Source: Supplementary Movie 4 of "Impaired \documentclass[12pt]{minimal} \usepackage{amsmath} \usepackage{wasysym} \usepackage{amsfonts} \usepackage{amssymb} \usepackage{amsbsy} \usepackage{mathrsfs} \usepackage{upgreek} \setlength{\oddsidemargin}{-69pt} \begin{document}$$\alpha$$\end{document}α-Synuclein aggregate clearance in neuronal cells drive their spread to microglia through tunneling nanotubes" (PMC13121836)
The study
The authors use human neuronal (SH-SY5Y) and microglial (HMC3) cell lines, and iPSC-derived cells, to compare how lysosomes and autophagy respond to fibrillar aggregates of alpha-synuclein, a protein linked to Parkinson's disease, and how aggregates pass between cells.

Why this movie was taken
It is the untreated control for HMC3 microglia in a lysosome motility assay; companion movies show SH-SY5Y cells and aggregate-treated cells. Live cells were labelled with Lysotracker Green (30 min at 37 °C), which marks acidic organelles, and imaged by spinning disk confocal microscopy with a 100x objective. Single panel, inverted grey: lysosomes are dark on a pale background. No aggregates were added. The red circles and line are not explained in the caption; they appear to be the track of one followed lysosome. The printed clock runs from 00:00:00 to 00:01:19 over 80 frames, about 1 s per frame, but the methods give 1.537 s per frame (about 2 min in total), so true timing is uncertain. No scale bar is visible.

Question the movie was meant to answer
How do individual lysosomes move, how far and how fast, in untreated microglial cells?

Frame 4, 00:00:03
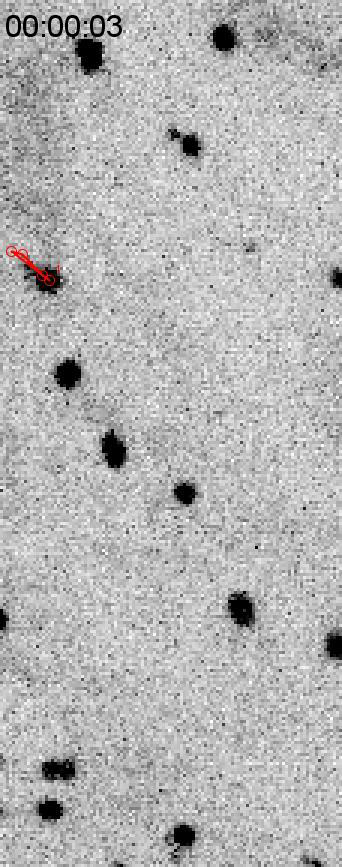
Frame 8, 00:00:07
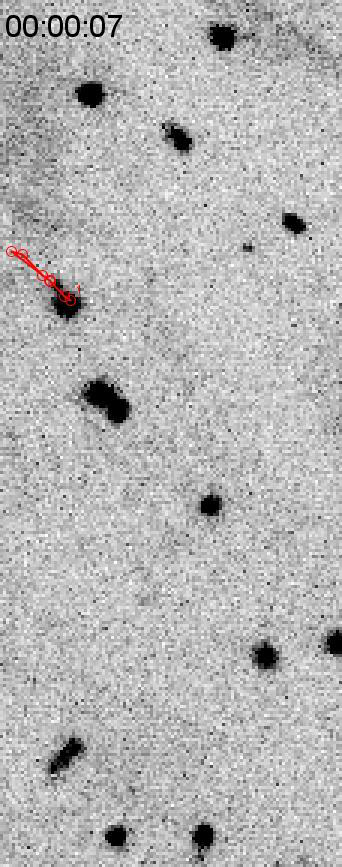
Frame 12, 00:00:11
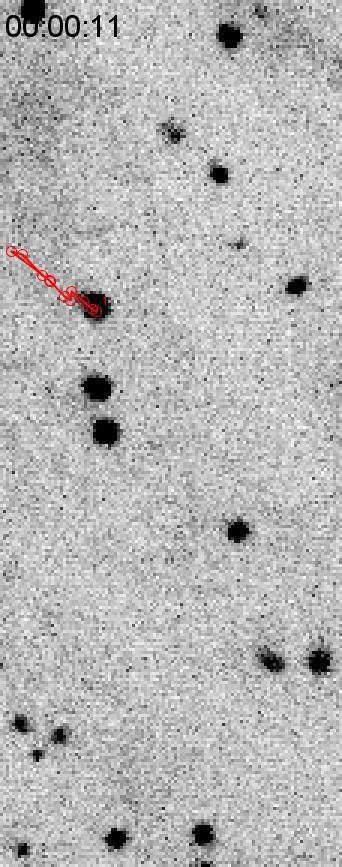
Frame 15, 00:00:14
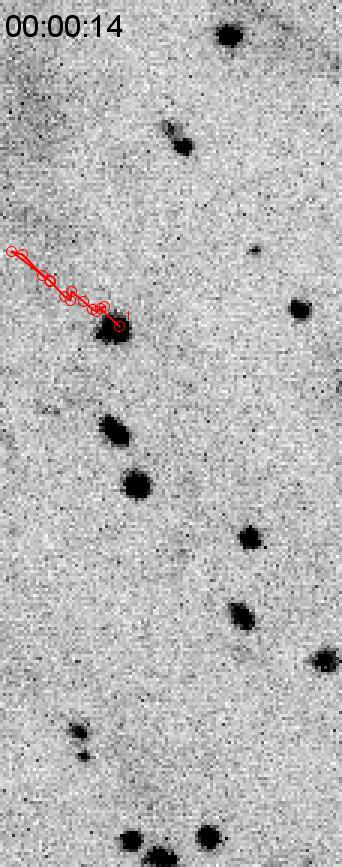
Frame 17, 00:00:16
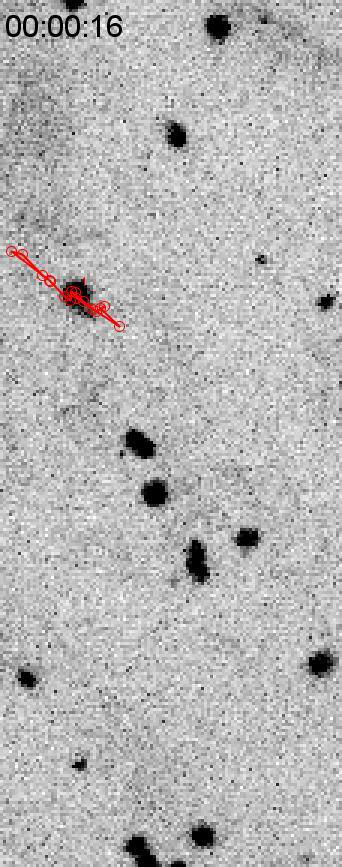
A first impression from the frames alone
One stationary faint organelle is visited again and again by mobile lysosomes. A weak Lysotracker spot seems to hold nearly the same place for most of the movie. A strong lysosome sits against it at about frames 4-8, runs off by frame 12 and returns by frames 15-17. A large newcomer then stalls beside it (about frames 24-34) and leaves. The large lysosome is beside it again around frames 46-48, while another faint organelle stops close by at about frames 43-44. The earlier notes treat these as separate contacts; read together they look like one recurrent stopping site. It could be an ER or actin contact site, a microtubule crossing, or a weakly acidic late endosome awaiting exchange. The link between visits is inference, and the spot dims often enough that two organelles could occupy the place in turn.

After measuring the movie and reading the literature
A faint spot brightens after a lysosome's visit
In one untreated microglial cell, a faint, nearly fixed acidic spot became about five times brighter after the first of three dockings by moving lysosomes and later dimmed; whether the visitor left something behind, and whether lysosomes favour this place, is untested.

First, what is not shown. The claim that lysosomes favour this place did not pass: ranks for occupancy, number of episodes and longest dwell change with the radius chosen, the site was picked after the fact, and persistent faint spots do not attract lysosomes in 0 of 2 further HMC3 movies. The cause cannot be tested in a one-dye movie.

What is seen, at one site in one cell, is this. Below the nearly immobile top lysosome, a dim acidic spot keeps its place to within a few pixels, with a shift of about 9 px late on. Weak signal is present there in every averaged period, but single early and late frames are near the noise, so one continuous object is not proven. Of five listed encounters three are dockings: a lysosome at frames 4-9, its return at 15-22, and a large lysosome at 23-35. The approaches at 43-48 are near passes.

The spot is not a constant landmark. It is about five times brighter after the first docking than before (21 to 106). Among roughly 149-215 independent lysosome passes elsewhere in the field, none left a rise of 50 units, against 79-86 here; the test recovers the site itself. This happened after only one of three dockings. The other two merge into one interval that ends with a fall. During it the small lysosome fades in place with no visible departure.

Why did it brighten? The visitor came in elongated and bright and left rounder and dimmer, as if it had left a partner or shared content. But this half of the argument is weak: five planes are taken per time point, and in this movie another lysosome appears about 21% brighter and sometimes doubled when it moves fast, without contact. The visitor's loss may be partly artefact; the static spot's gain is less easily explained that way, although movement in depth remains possible.

The paper uses this movie for track length and velocity only (Supplementary Fig. 2). Pausing and reversal of endolysosomes at microtubule intersections (PMC5482975), stalling at actin patches (PMC6669925) and kiss-and-run contacts (PMC8186482) are known. I conclude that this is most likely a usual pause-and-contact point whose occupant or content changed. What remains is a single HMC3 example, worth repeating with unsaturated two-dye loading and tubulin, ER or LAMP1 labels.

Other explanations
(a) One constant inert organelle (10%): near-fixed position for; 5-fold rise and later changes against.
(b) Specialised recurrent contact site, ER, actin or microtubule crossing (12%): repeated docking and reversal for; ranks unstable with radius, zero strong-lysosome occupancy at three other persistent faint spots (near crop edges), and null correlation in two movies against.
(c) Focus change or projection artefact (23%): five 1-µm planes per time point; motion-related flux inflation and doubled images are real here (large lysosome elongated 1.5-1.6 in frames 22 and 50), so the visitor's two lobes (elongation 1.9-2.3 in frames 2-3) and part of its loss of signal may be artefact. Axial movement could make the spot brighten and the small visitor fade. Against a pure motion artefact: the static site stays bright in frames 9-14 after the visitor moves off.
(d) Bleaching: cannot explain a rise.

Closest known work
Nearest opened: PMC5482975 (passages): endolysosomes pass, pause, switch or reverse at microtubule intersections (citing Bálint 2013). Same: pausing and reversing at a local point. Different: microtubules imaged; no dim resident that changes brightness.
PMC6669925 (opened in passages): lysosomes stall at dendritic F-actin patches, with randomised-position control. Same idea of stopping places; marked structure, neurons.
PMC8186482 (opened in passages): tethering and kiss-and-run between late endosomes and lysosomes. Same proposed contact and content exchange; EM in HeLa.
Abstract only: PMC5026700, PMC11151095 (kissing and fusion), PMC8316374 (SNX19 ER tethering reduces motility).
Left as new: only the single unlabelled example in HMC3 of a static acidic spot brightening after a docking; no new mechanism.

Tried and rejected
Measurements against my reading: site occupancy, episodes and dwell do not consistently exceed other positions; persistent faint spots and lysosome occupancy correlate at 0.02-0.07 here and about 0 in Movies 5 and 6; 2 of 3 dockings end without a rise; a fast-moving lysosome gains about 21% flux without contact, which weakens the visitor's apparent one-third loss.
Constant-landmark reading: rejected by brightness changes. Transfer from the small docked lysosome to the large one in frames 23-28: large flux 88-112 before, 98-117 during, saturated; undecidable. Second site, frames 49-67: small lysosome (40-43) and faint body (18-30) overlap at 48-66, then part at 49-56 and 12-20; the lysosome ends brighter and the faint body dimmer, but overlap, motion and focus can explain it and it was not tested further. The first null test failed its positive control because single-frame gaps were not filled; replaced by a check.
Limits: saturated display, no scale bar, overlay hiding part of the field.

